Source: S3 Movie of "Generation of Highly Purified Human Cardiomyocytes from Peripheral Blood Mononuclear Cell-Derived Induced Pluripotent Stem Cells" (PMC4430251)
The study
The authors reprogram T cells from human blood into induced pluripotent stem (iPS) cells, differentiate them towards cardiomyocytes as floating aggregates (activin A, BMP-4, bFGF), and test ways of removing the other cell types. One way is metabolic selection: glucose-free medium containing lactate, which cardiomyocytes can use as an energy source.

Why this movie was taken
Cultures judged not pure enough after a first lactate treatment in suspension were dissociated, plated on gelatin-coated plates and given a second lactate treatment as a monolayer. This movie shows plated cells on day 35 after the start of differentiation, before that second treatment. Single panel, greyscale transmitted-light view, apparently live and without a fluorescent marker, so cell types are not labelled. 97 frames; frame interval and duration are not stated. Scale bar 100 µm. S4 Movie has the same caption; this file is matched to S3 by its number.

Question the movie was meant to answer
What does the plated culture look like at this stage, and what, if anything, do the cells in different parts of the field do during the recording?

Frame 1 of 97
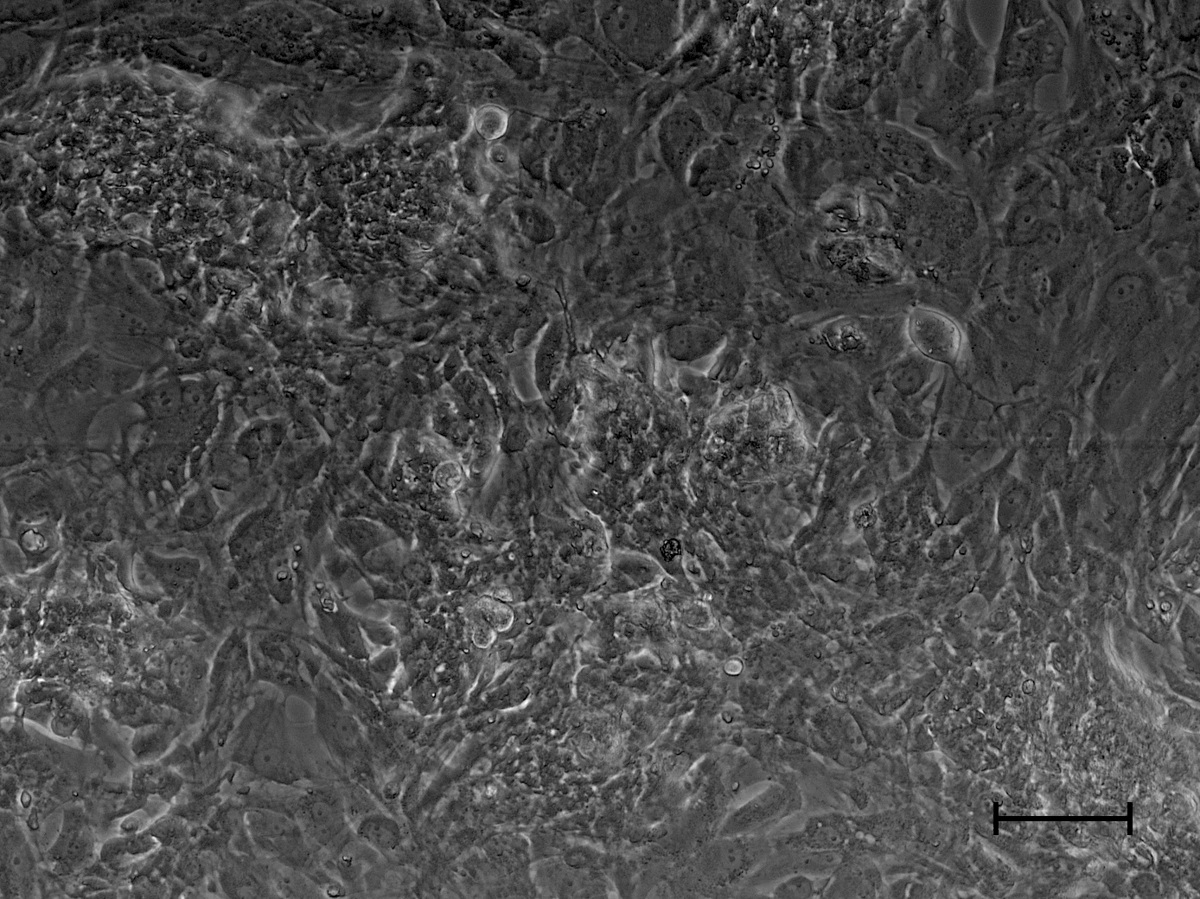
This is a mixed culture descended from human iPS cells, 35 days into cardiac differentiation. Activin A, BMP-4 and bFGF steer cells through mesoderm towards heart muscle, but some take other fates, and the first lactate treatment left too many of these. Cardiomyocytes can oxidise lactate through pyruvate in their mitochondria, whereas many proliferating cells depend on glucose; the second treatment will exploit that difference. Cardiomyocytes also generate their own action potentials, whose calcium transients drive sarcomere shortening, and gap junctions spread the beat to neighbours. Rhythmic movement would therefore be the best label-free clue to where they lie.

The replated cells now form a nearly confluent but uneven layer. Compact, granular patches, where small cells seem packed or piled together, adjoin broad, thin cells with oval nuclei and distinct nucleoli. The patches are probably candidates for cardiomyocyte-rich islands, and the spread cells may be fibroblast-like or other stromal cells, but shape alone cannot assign either identity. A few rounded, refractile cells sit on the layer and could be loosely attached, dividing or dying. Some thin processes run over the flat cells; their origin is unclear. One still frame cannot show whether any patch contracts, or whether contracting patches are coupled.

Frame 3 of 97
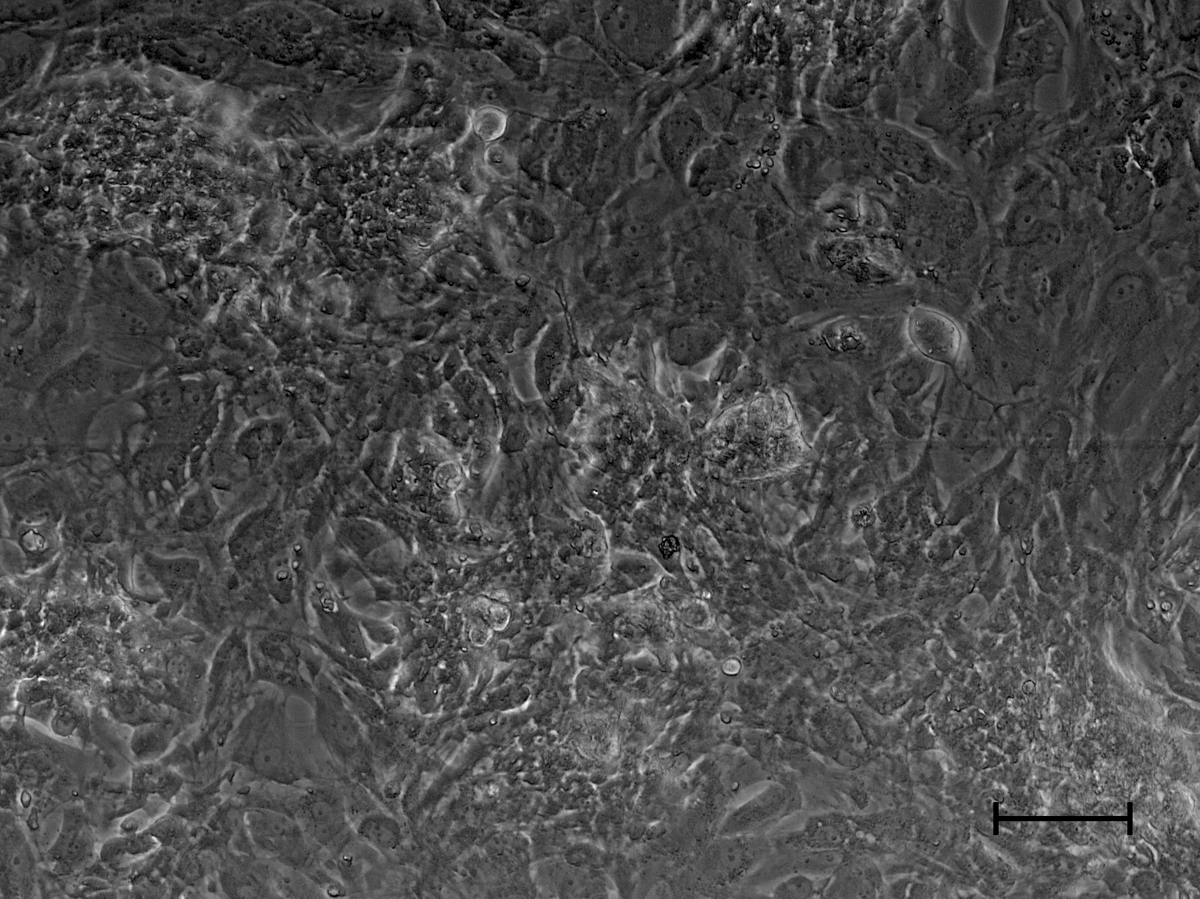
The cells in several compact patches shorten together, the first sign of contraction in this culture. Movement begins by frame 2, at roughly a fifth of its later size, and is well developed in frame 3. The granular patches next to the rounded, refractile cell and the mound near the centre of the layer draw inward, and so do other compact patches scattered through the layer, while the large bright-rimmed cell with a long process hardly moves. Converging movement at several separate sites argues against stage drift or a focus change across the whole field.

Cardiomyocytes probably drive it: calcium released after an action potential would let myosin pull on actin and shorten the sarcomeres. The rounded cell moves one to two micrometres towards its neighbouring patch, and flat cells bordering the patches also shift, so both may simply be tugged. Patches changing in the same frames could be electrically coupled, but separate pacemakers could coincide. Relaxation and repetition must follow before this counts as beating.

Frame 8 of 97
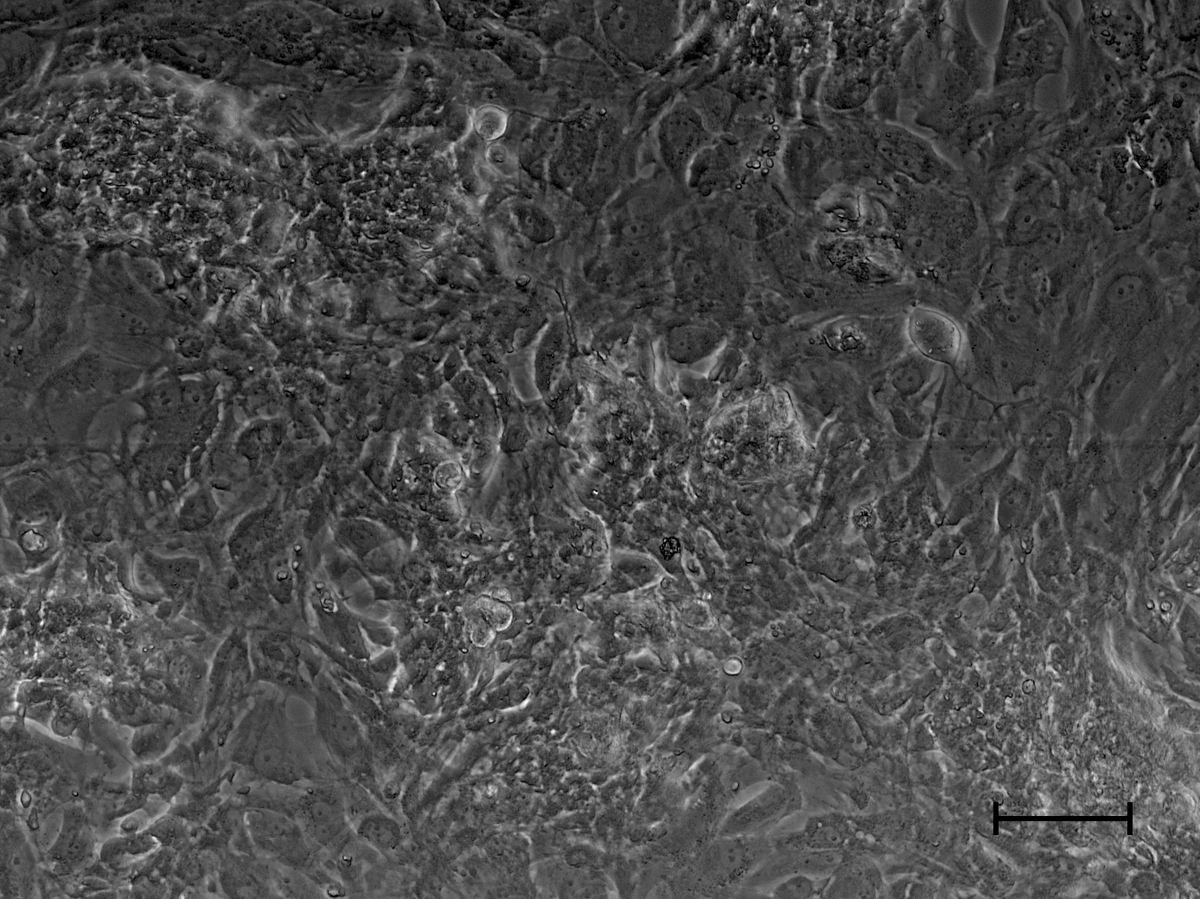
The contracting cells reach their fullest shortening around frame 5 and then begin to lengthen, so the relaxation half of a twitch is under way by frame 8. At the peak, cells at the edge of the mound have moved up to about 5 micrometres inward. By frame 8 the mound keeps roughly two fifths of that displacement and the granular patch beside the rounded cell about a fifth, and the mound's drawn-in rim has softened. In cardiomyocytes, relaxation follows when calcium is pumped back into the sarcoplasmic reticulum or out of the cell, so that myosin releases actin and the stretched surroundings recoil. That is probably what happens here, and it makes a lasting cramp or slow cell spreading less likely.

The refractile clump next to the mound moves towards the contracting cells beside it and then back, probably carried by the layer beneath. The bright-rimmed cell and flat cells far from any patch stay almost still. One shortening and partial return is still not a rhythm.

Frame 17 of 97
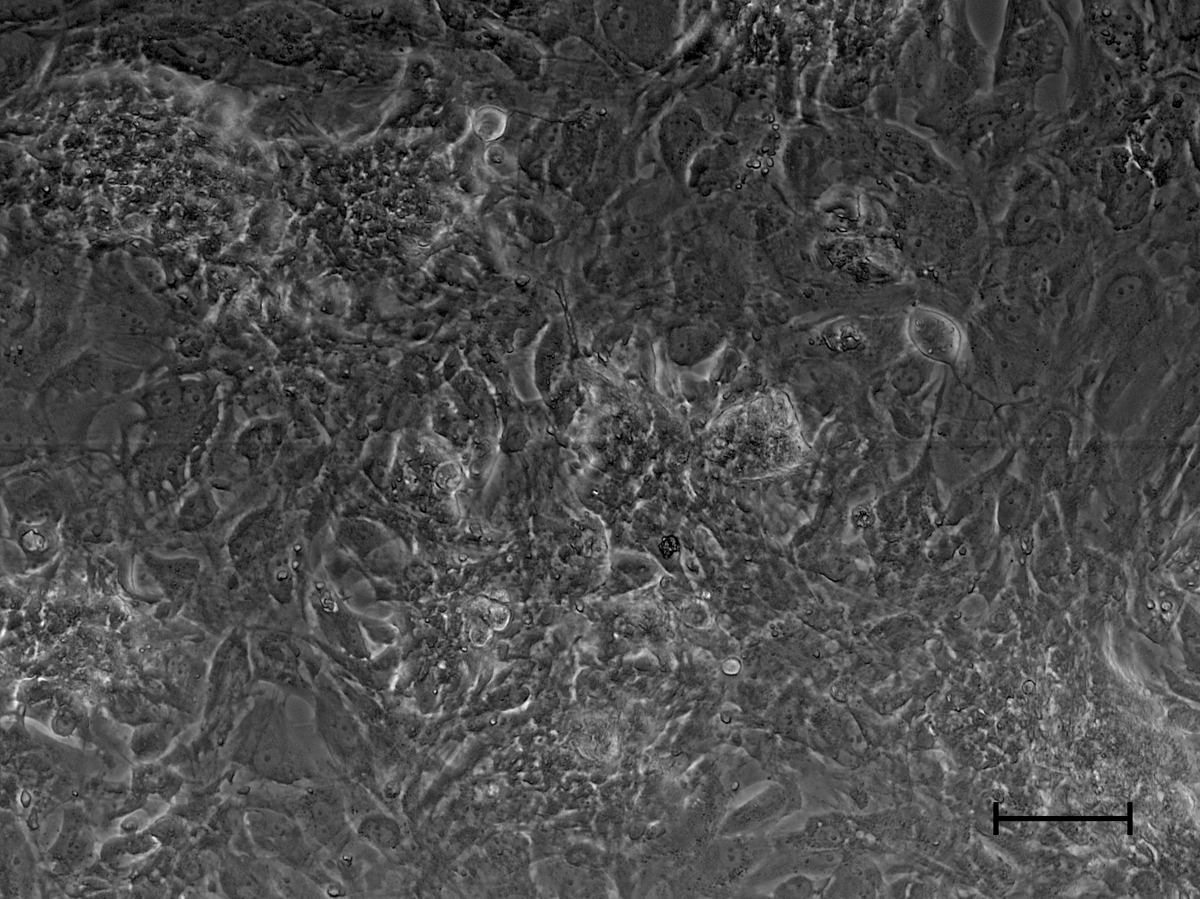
The beating cells finish relaxing, rest, and then shorten a second time, so the twitch repeats, as expected of heart muscle. Lengthening continues until about frame 11 or 12; the layer is then still for only about four frames. Shortening restarts by frame 16 and is about three quarters complete in frame 17, when the mound's rim sharpens again. A gradual release, a rest and an abrupt shortening fit a pacemaker-like cycle, in which cardiomyocytes slowly depolarise to threshold and the action potential then triggers calcium release. It argues against random cell crawling, though two beats cannot establish regularity.

The paired granular patches and the other compact patches shorten in those same frames, and the refractile clump is pulled again. A second near-coincidence makes electrical coupling more plausible, but too few frames catch the onset to show whether a wave spreads. The bright-rimmed cell and distant flat cells still hardly move, consistent with non-muscle cells, although quiescent cardiomyocytes could look the same.

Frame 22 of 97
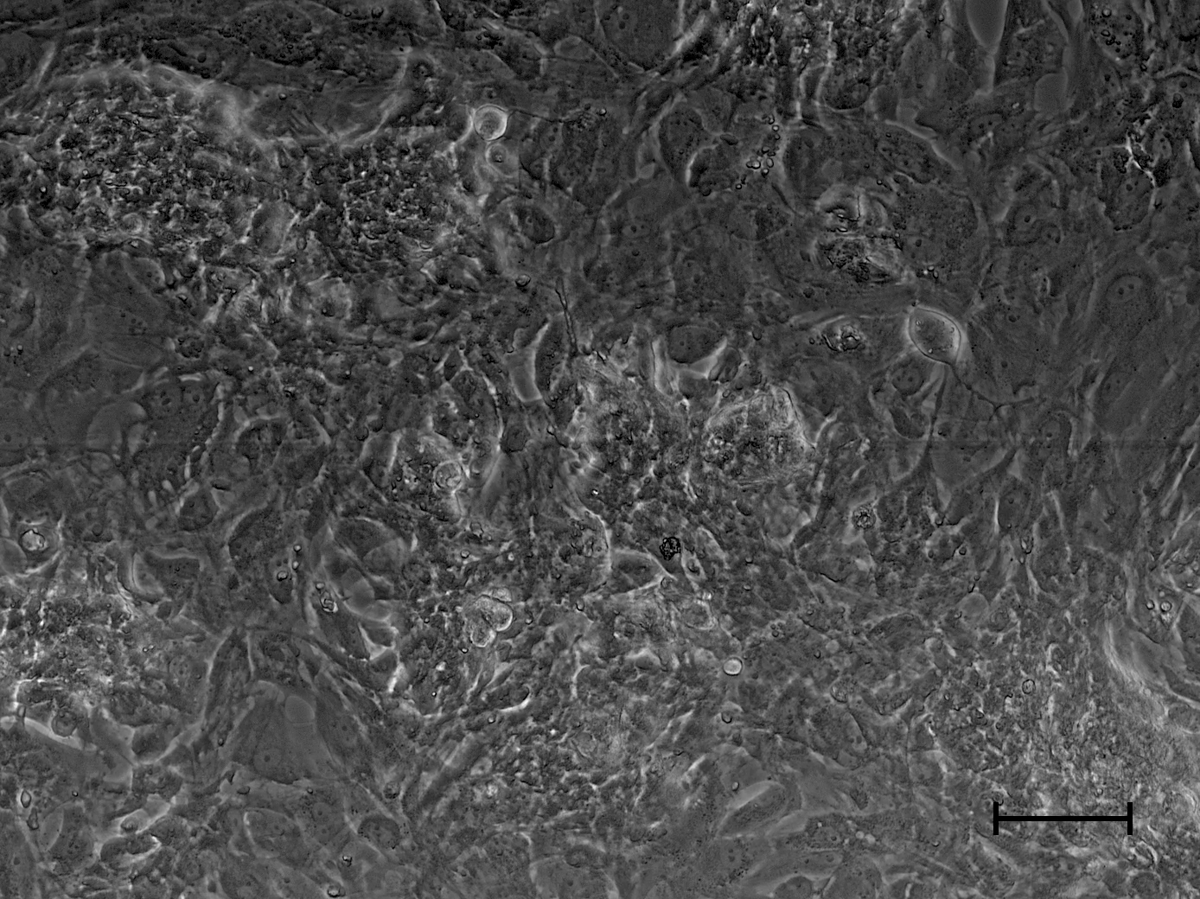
The beating cells complete their second shortening by about frame 19 and are well into relaxation by frame 22, though not yet at rest. At frame 22 the mound keeps about two fifths of its peak displacement and the granular patch beside the rounded cell about a fifth, much as at the same stage of the first twitch. Shortening took two or three frames; release is more gradual. That asymmetry fits cardiomyocytes, in which calcium is released abruptly but cleared more slowly by pumps and exchangers after the action potential repolarises.

The refractile clump moves back with the layer, which supports its being pulled passively. The paired patches begin to lengthen at about the same time as the mound, although the mound's upper cells release more slowly. Near-matching onset strengthens the case for coupling through gap junctions, though a shared mechanical tug remains possible. Flat cells bordering the patches move back with them, whereas distant ones stay still. The two onsets lie about 14 frames apart; a third beat would test regularity.

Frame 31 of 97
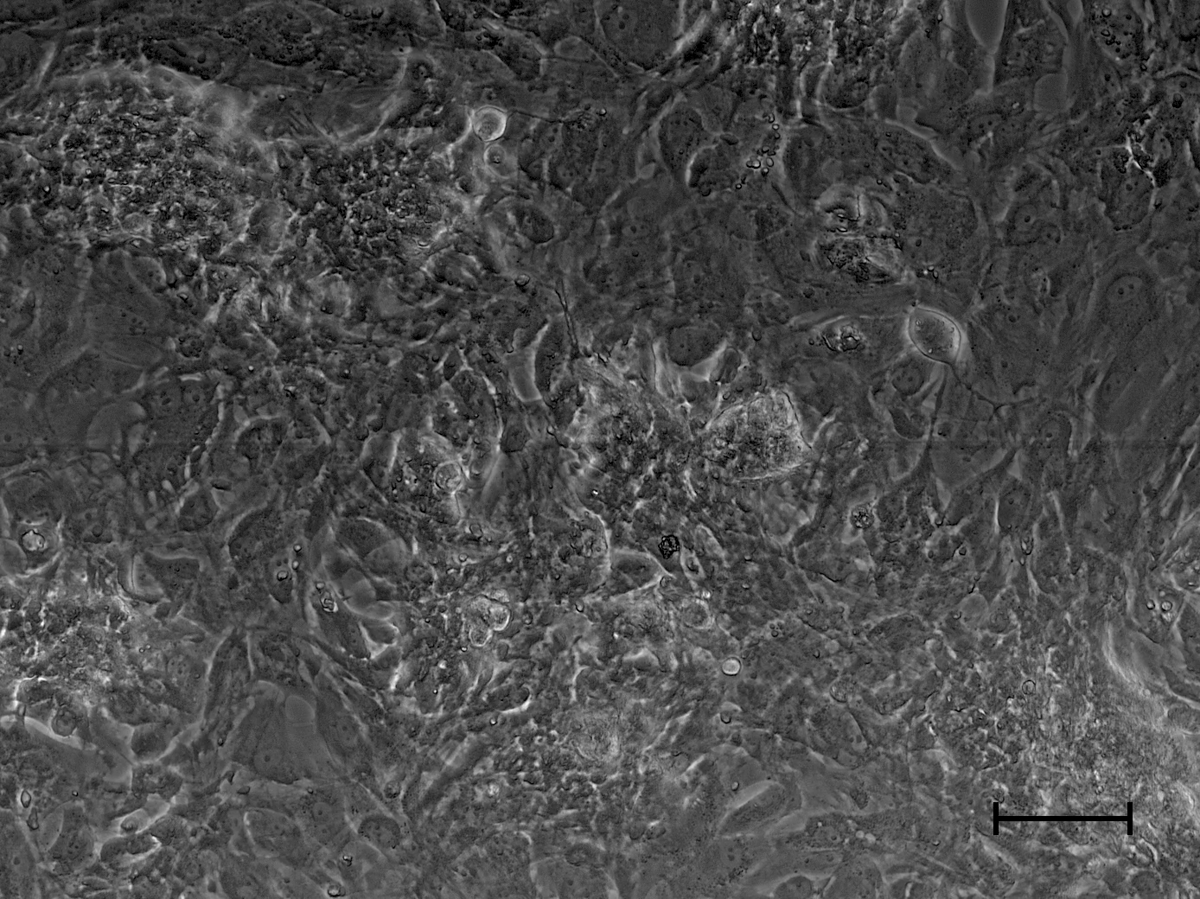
The cardiomyocyte-like patches finish their second relaxation and then fire a third beat, whose timing makes a regular rhythm likely. Lengthening ends by about frame 25 or 26, and the layer rests through frame 29. Shortening is visible in frame 30 and mostly complete in frame 31, redrawing the mound's sharp rim and curved edge. This onset again falls about 14 frames after the one before. Such even spacing fits a steady pacemaker, in which inward currents, and perhaps rhythmic calcium release from the sarcoplasmic reticulum, bring the membrane to threshold at a constant pace. Without a frame interval, the beat rate cannot be given.

The paired granular patches and the other compact patches shorten in that same short window. Independent pacemakers would be expected to drift apart, so three near-matching onsets favour electrical coupling, although a mechanical tug is not excluded. The rounded cell is drawn towards the patch, flat cells at the patch borders shift, and more distant ones remain still, so shortening stays confined to part of this mixed layer.

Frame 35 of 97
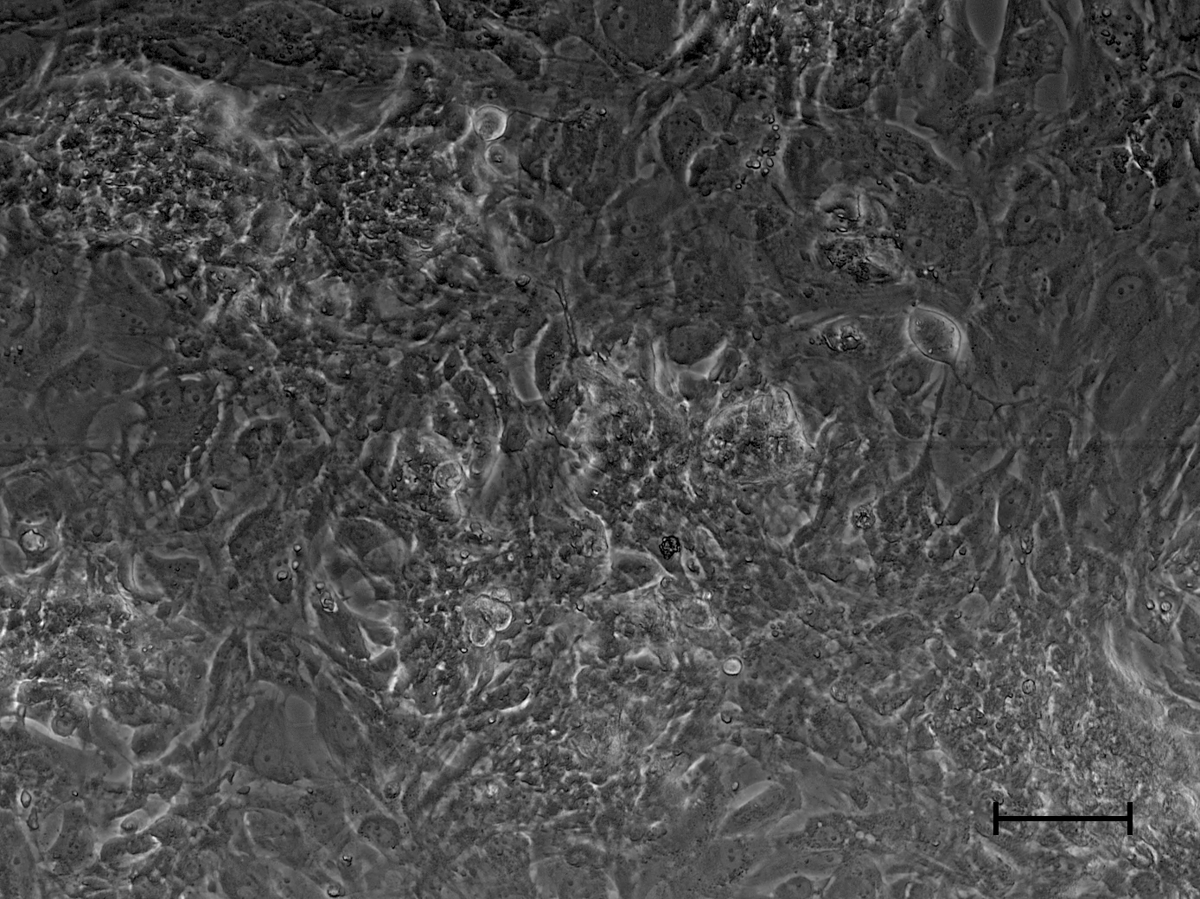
The beating cells pass the peak of their third twitch around frame 32 and are about half relaxed by frame 35. Release is gradual: each frame after the peak gives back a little more, without a long hold. The mound's upper cells keep about three fifths of their displacement in frame 35, the granular patch beside the rounded cell nearer two fifths. The same ranking appeared in the earlier beats, so the mound's cells may repolarise or clear calcium more slowly, or may recoil against a different load; movement alone cannot separate these.

The granular layer deeper in the sheet also shrinks inward and then re-expands, which fits active shortening there rather than a simple pull from the mound, because a pulled region should stretch or slide instead. The refractile clump and the flat cells beside the paired patches travel back with their neighbours, as expected of tissue attached to the contracting cells.

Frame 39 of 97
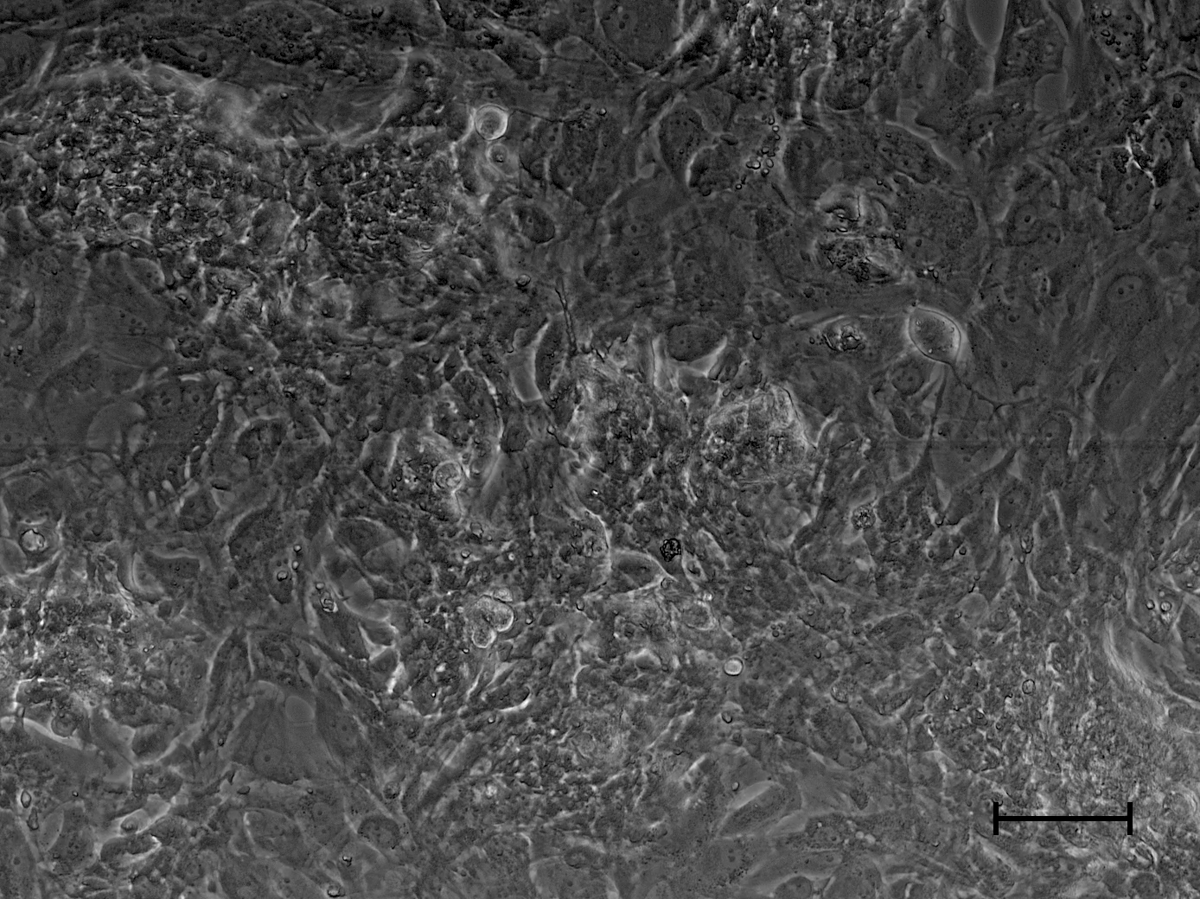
The beating cells finish relaxing from their third twitch, which is the main event of this interval: about half the displacement remains at its start, and it falls to a few per cent by frame 38 or 39. Recovery is therefore complete but not sudden. As cytosolic calcium falls, troponin and tropomyosin again keep myosin off actin, so force drops and the stretched surroundings pull the patches back to their resting outlines. Meanwhile the pacemaking cells are probably depolarising slowly towards their next threshold, which transmitted light cannot show.

No patch twitches on its own during the release. That modestly favours shared pacing over several independent rhythms, although such a short window could miss a slow one. The bright-rimmed cell stays still, so its identity remains open. If the 13 to 14 frame spacing holds, the next contraction should begin around frame 43 to 45.

